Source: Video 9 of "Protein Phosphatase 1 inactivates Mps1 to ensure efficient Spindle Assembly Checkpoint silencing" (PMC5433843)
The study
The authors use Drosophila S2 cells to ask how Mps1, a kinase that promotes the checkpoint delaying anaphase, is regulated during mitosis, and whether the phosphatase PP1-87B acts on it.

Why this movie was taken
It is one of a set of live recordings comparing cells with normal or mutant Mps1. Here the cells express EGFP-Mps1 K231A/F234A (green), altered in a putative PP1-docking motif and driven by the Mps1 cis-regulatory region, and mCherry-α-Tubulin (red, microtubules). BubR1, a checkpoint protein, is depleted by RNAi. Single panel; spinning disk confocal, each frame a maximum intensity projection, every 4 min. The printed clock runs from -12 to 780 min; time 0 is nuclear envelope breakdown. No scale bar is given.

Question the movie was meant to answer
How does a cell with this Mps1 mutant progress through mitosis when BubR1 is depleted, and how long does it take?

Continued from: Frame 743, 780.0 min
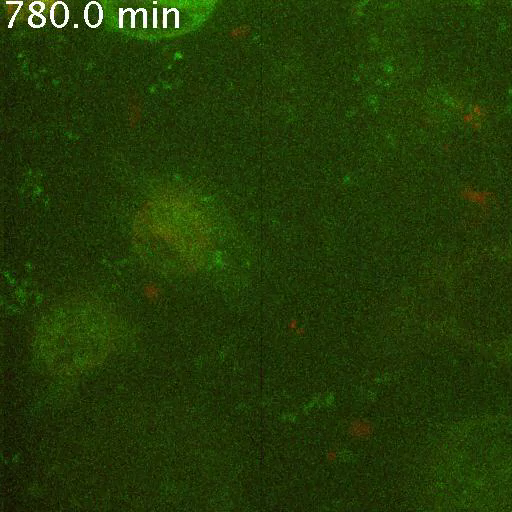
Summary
Mps1 at unattached kinetochores promotes assembly of a checkpoint inhibitor that restrains the APC/C until chromosomes attach; PP1 is thought to oppose it. Here Mps1's putative PP1-docking motif is altered and BubR1, part of the inhibitor, is depleted.

From -12 to 0 min the S2 cell resolves one tubulin focus over its nucleus into two asters, and mutant Mps1, until then excluded from the nucleus, loads onto probable kinetochores at envelope breakdown. By 4 min a bipolar spindle forms. Between 8 and 16 min its centrosomes appear to detach, and a side bundle links one to mid-spindle, where Mps1 lingers. Kinetochore Mps1 falls to about 40% of its 4 min level at 8 min and about 6% at 20 min.

The spindle is about half as long again by 28 min, and at 32 min notches flank it and two probable chromatin masses lie beyond its ends. The furrow is clear by 40 to 44 min. Midzone microtubules compact into a bridge by 72 min that thins slowly; a fine tubulin link remains until about 212 min, and the gap is open by 284 min. The daughters remain in interphase, changing shape, until 780 min.

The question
The movie answers this for one cell. It progresses through a transiently disorganised spindle to probable anaphase onset 24 to 28 min after envelope breakdown, then divides into two cells. Spindle elongation at 28 min, notches and separated masses at 32 min, the deeper furrow at 44 min and the bridge at 72 min show that it does not arrest.

Companion recordings give the contrast: a cell with the same mutant Mps1 and BubR1 present (Video 8) enters anaphase at 170 to 175 min, and a cell expressing normal Mps1 (Video 7) at 98 to 105 min. The short mitosis here therefore fits a mutant-induced delay that needs BubR1. It is even shorter than in the normal-Mps1 cell, consistent with BubR1 also setting basal timing; in fly neuroblasts some BubR1 mutations shorten mitosis (PMC5155540). These are single cells, depletion is not shown in the movie, and chromosomes are unlabelled, so timing is inferred at 4 min sampling and accurate segregation is unproven. The long interphase recording adds nothing to mitotic duration.

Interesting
1. The centrosomes appear to separate from the spindle poles at 8 to 16 min, and tracking suggests that one then travels along the midzone so that one daughter inherits both, yet the cell divides in two. I am moderately sure of detachment, less sure of inheritance. BubR1 loss need not be the cause: the BubR1-containing mutant cell of Video 8 also makes a side bundle and third pole at 10 to 20 min, but becomes bipolar by 25 min and aligns its chromosomes before anaphase. Centrosome and chromosome markers, with and without BubR1 RNAi, would test it.

2. Mps1 leaves kinetochores early here, whereas in Video 8 it stays on aligned kinetochores for more than two hours. Probable anaphase follows its near-disappearance by only a few minutes. Residual checkpoint activity may have waited for late attachments, or the short mitosis may simply end first. Confidence is low. Mad1 and cyclin B reporters, measured BubR1 depletion and colchicine challenge could distinguish these.

3. The daughters' visible bodies shrink between 144 and 384 min, the sister's by about 70% and the fan daughter's by about a third. Reduced spreading, thin unseen lamellae or light-induced stress could explain this, and bleaching may hide thin regions. I am confident of the change, not its cause. A membrane marker, thicker stacks, reduced illumination and undivided control cells would help.

